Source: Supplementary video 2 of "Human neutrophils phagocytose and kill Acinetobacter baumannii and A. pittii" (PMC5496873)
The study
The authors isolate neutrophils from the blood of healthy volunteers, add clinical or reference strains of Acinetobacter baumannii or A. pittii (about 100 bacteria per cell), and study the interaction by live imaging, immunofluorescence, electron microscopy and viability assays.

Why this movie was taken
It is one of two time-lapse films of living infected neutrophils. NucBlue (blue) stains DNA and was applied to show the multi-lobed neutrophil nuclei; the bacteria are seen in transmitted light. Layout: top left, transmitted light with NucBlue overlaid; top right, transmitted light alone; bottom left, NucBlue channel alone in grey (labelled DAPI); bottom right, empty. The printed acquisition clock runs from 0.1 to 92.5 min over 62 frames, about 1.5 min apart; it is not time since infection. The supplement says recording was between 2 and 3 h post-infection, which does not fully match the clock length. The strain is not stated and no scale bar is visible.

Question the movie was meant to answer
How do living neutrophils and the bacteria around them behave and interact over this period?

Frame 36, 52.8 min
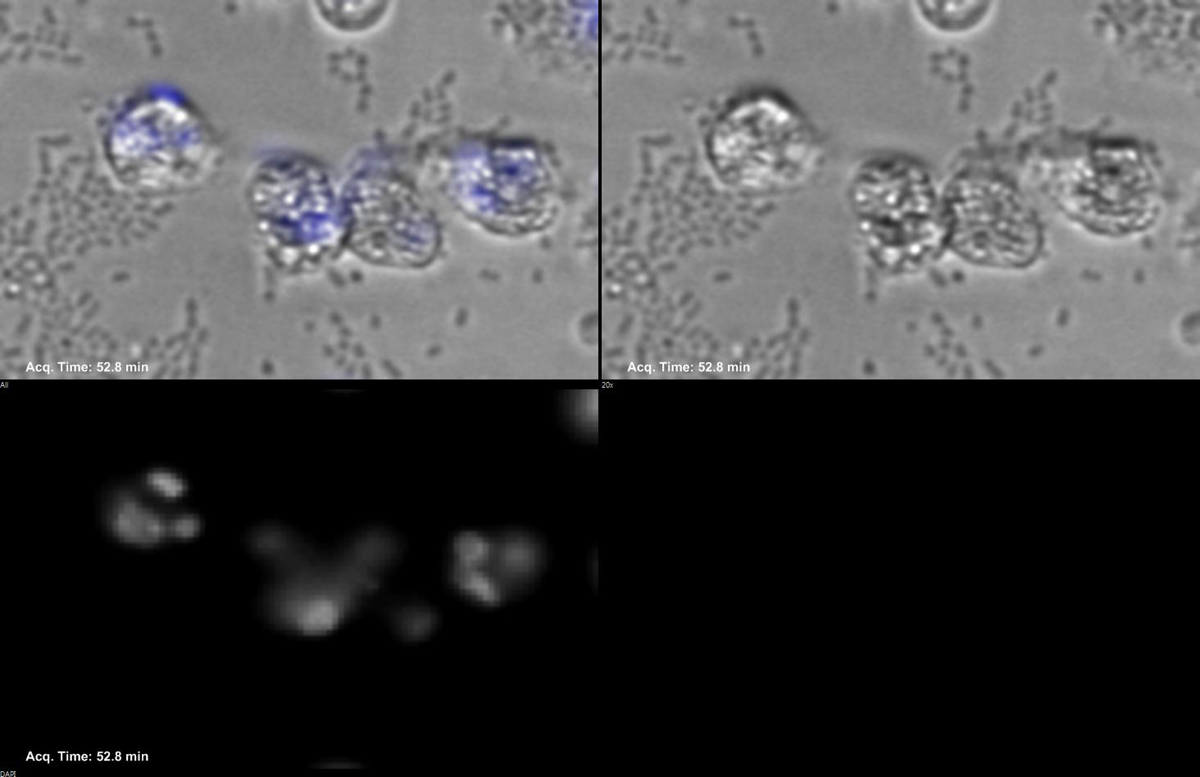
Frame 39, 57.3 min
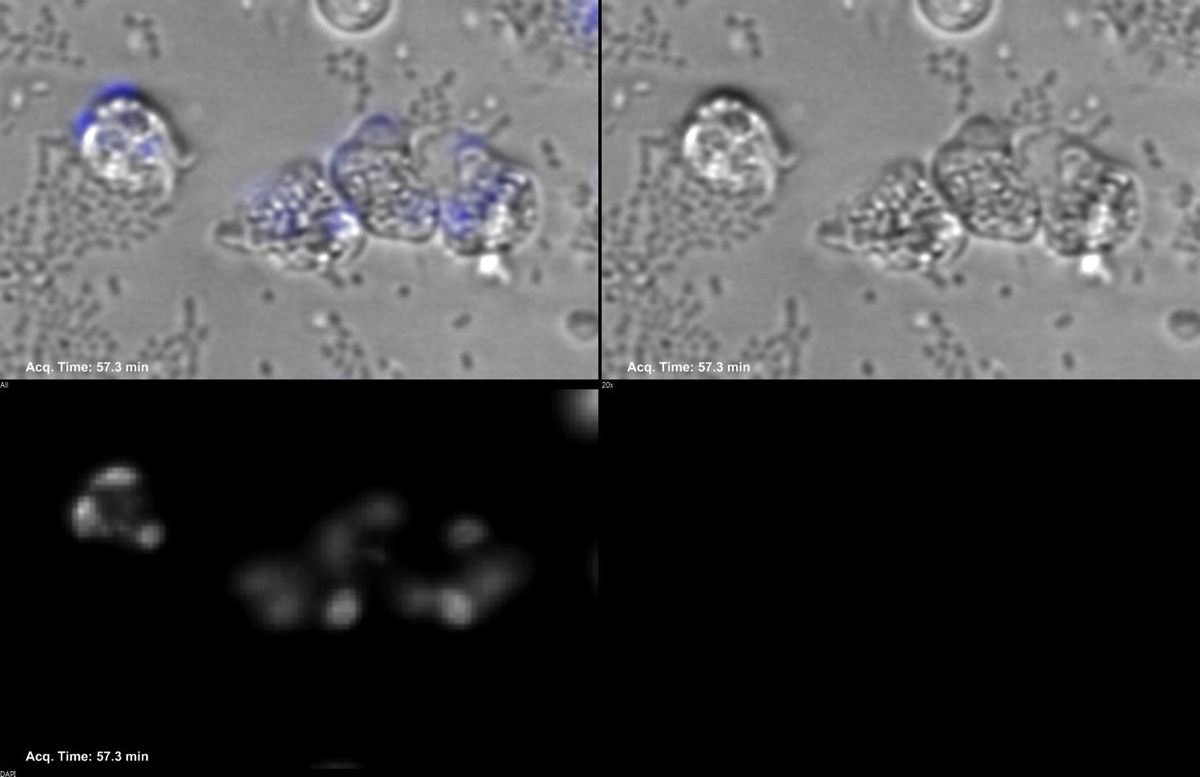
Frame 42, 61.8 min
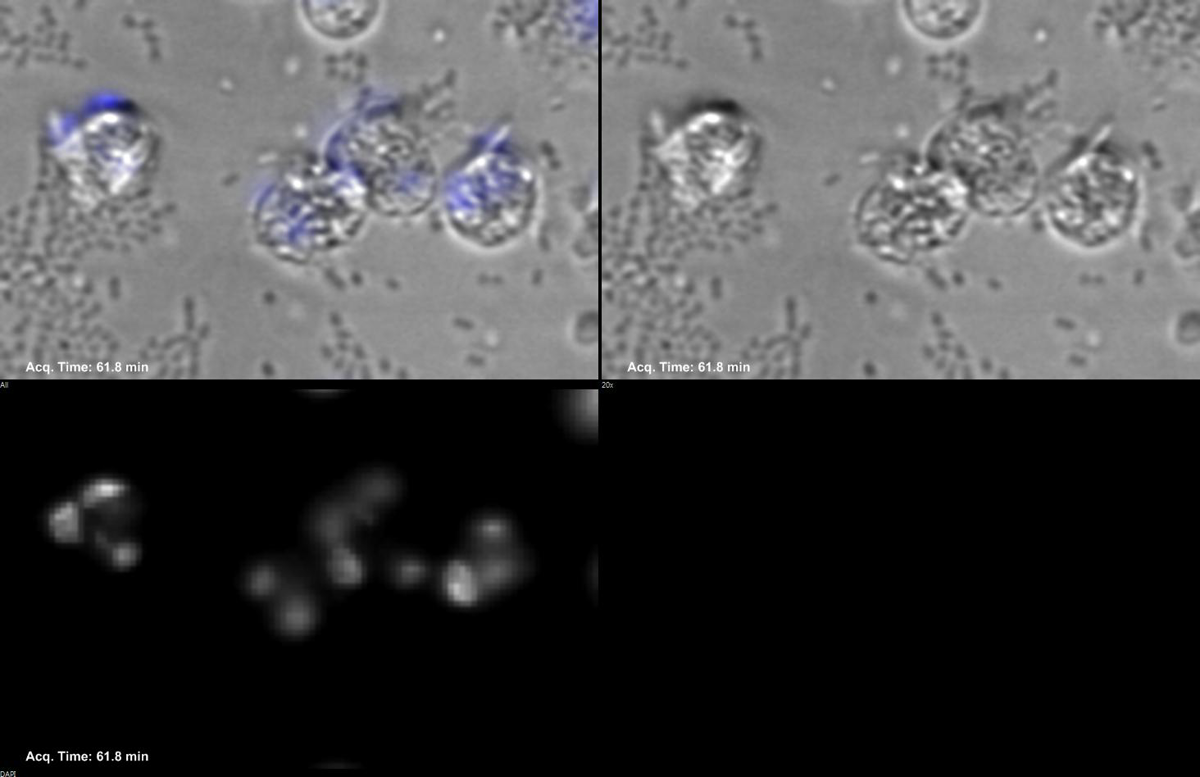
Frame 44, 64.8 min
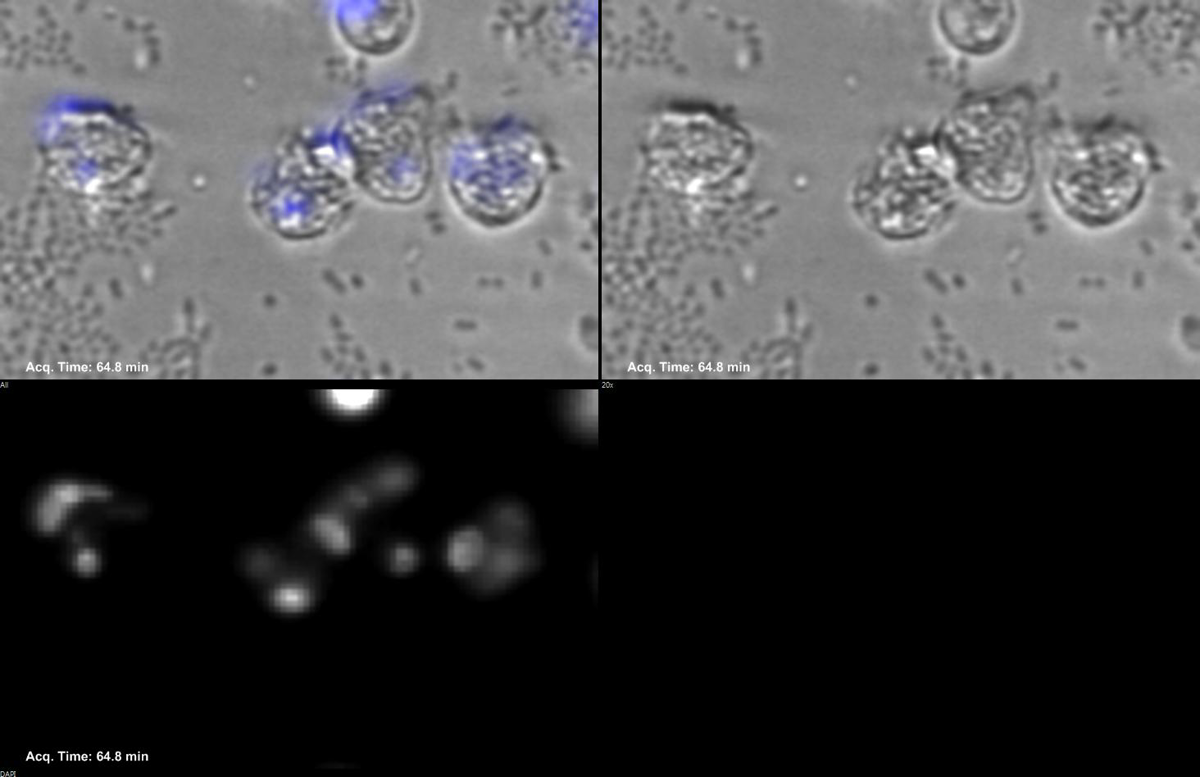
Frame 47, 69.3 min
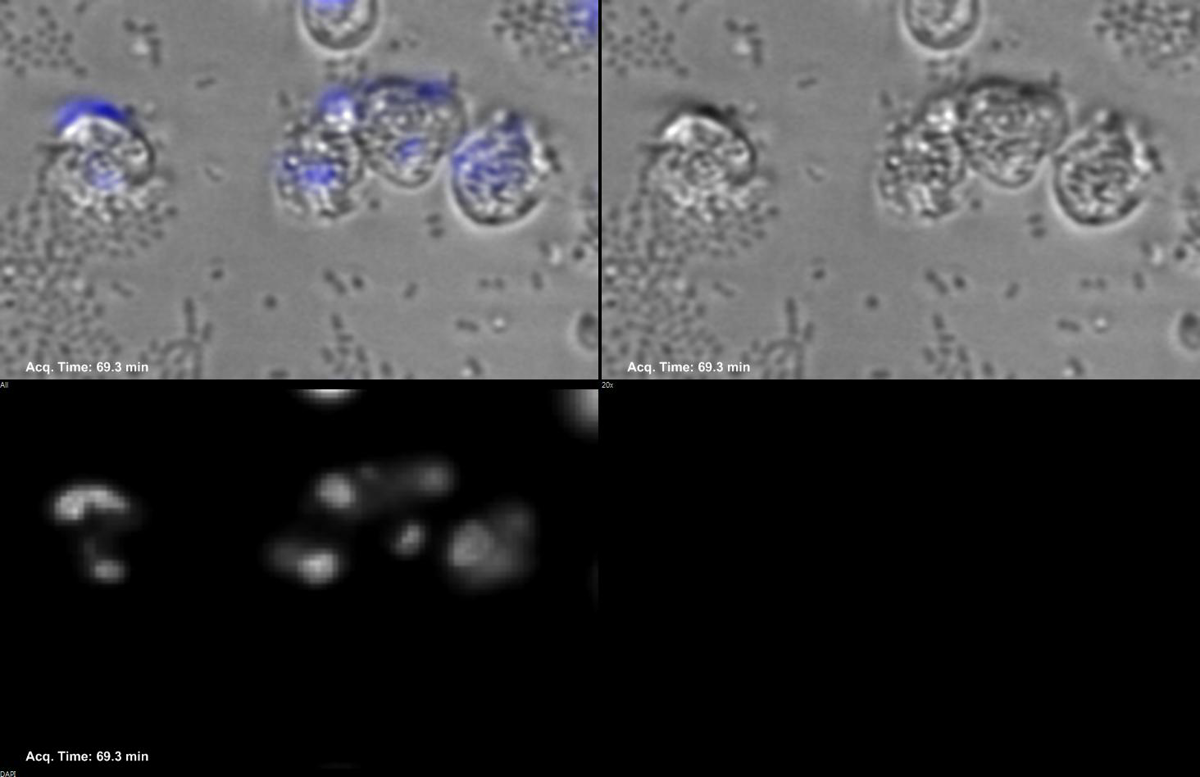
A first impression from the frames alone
Rods released from under neutrophils hardly multiply for about 43 min. From frame 34 to the end the uncovered rods stay as a pair plus about one neighbour, in nearly the same arrangement. Earlier in the film a free pair became four rods by 9.1 min and about eight by 54.3 min. So these rods are either damaged, in lag or dead although they look intact. Inference: brief neutrophil contact, or uptake followed by release, could stop growth without removing the rod, so visible rods would not all be survivors. The sample is only a few rods, and growth elsewhere may also have slowed, so contact cannot yet be blamed.

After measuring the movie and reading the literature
Most bacteria uncovered by neutrophils still divide
Of three bacteria seen emerging from under moving neutrophils, two split in two within about 40 minutes and one did not, while three of four bacteria in the open split in the same film, so growth arrest is not shown, although a mild slowing cannot be ruled out.

What could not be tested comes first. The film cannot show whether any rod was swallowed and released, and it has no dye for damaged bacteria. A real test of slowed growth would need many rods of known history; I could follow three uncovered rods and four in the open.

The claim is that rods uncovered by neutrophils at about 48-50 min hardly multiply to the end, perhaps because contact stopped them. After drift correction, a long rod, A, and a round body, B, emerge at frames 32-33 and stay in place. That part is right. A third rod, E, had emerged from the same newcomer cell at frame 26.

Two of these three divide. A is one rod at frame 35 and two cells at frame 53, with a deepening dip in its middle from 0.95 to 0.29. E separates into two by about 62-69 min. B does not divide and its measured length does not rise, though it appears to tip from end-on to lying flat.

Three of four rods in the open, C, D and F, divide once in the same period; the fourth, G1, only lengthens. Open rod F stays compact for about half an hour before growing. One early open rod doubles in about 52 min, another patch in about 29 min, so generations vary and about 40 min is close to one. If the reader's fast benchmark is the pair below the cell, it is inflated by drift that brings a further rod into view.

Against this reading, A, B and E all elongate more slowly than C and D, although A and E overlap G1. A mild slowing is therefore not excluded. B alone might be damaged, but an end-on rod would look the same.

In Supplementary video 1 one group, touched and partly covered by a neutrophil, grows from four rods to roughly twenty. It was never seen fully covered, so this supports growth after contact, not after release.

The source paper reports that attached bacteria divide rapidly while ingested ones are killed, and its counts rise with and without neutrophils. No figure viewed follows uncovered rods.

I conclude that growth arrest of the uncovered rods is not shown: 2 of 3 divide, against 3 of 4 in the open. Any cause, and any mild delay, remains untested.

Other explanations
1. Contact stops all uncovered rods: against, 2 of 3 divide. About 2%. 2. Mild slowing or lag after contact: for, lower slopes of A, B, E than C, D; against, overlap of A and E with G1, and open F stays compact for about half an hour. About 8%, not excluded. 3. B alone is damaged or dead: 1 of 3 fits, but end-on orientation fits too; cannot be separated, about 5%. 4. The rods were not internalised or released but lay under the cell or slid in: history unknown. A rod about 10-20 px from the later sites is last seen touching the cell at frame 5 and is covered by frames 6-7; A's own site was bare.

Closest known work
Nearest opened: PMC5496873, the source: same film, reports attached bacteria dividing and ingested ones killed; no single-rod lineages. PMC5808340 (passages read): A. baumannii is not sterilised and is weakly phagocytosed by neutrophils at early times; no lineages. PMC5552669 (passages read): states that 10-15% of Yersinia pestis survive neutrophil phagocytosis and eventually replicate and escape; different organism, and ingestion was measured. PMC3430864 (search abstract only): live expulsion of Candida from macrophages. What is left as new: only an anecdote, that 2 of 3 uncovered rods divide, which is expected from known growth.

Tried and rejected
Area and integrated darkness are disturbed by halos, floating bacteria and focus: A's darkness slope is 0.0006/min although it visibly divides, and B's is -0.0071. Length slopes have the same weakness, and their intervals ignore correlation between frames. The dip measure finds the visible divisions of C and D (positive control); A's frame-61 value and C's post-division extents include noise or neighbours and were not used. I first took D as uncovered; its site is bare at frames 24-28 and it appears in the open at frame 30, so it was moved to the open group. No consecutive frames are exact duplicates. Searches on release, growth arrest and expulsion found no report of this; weak evidence.

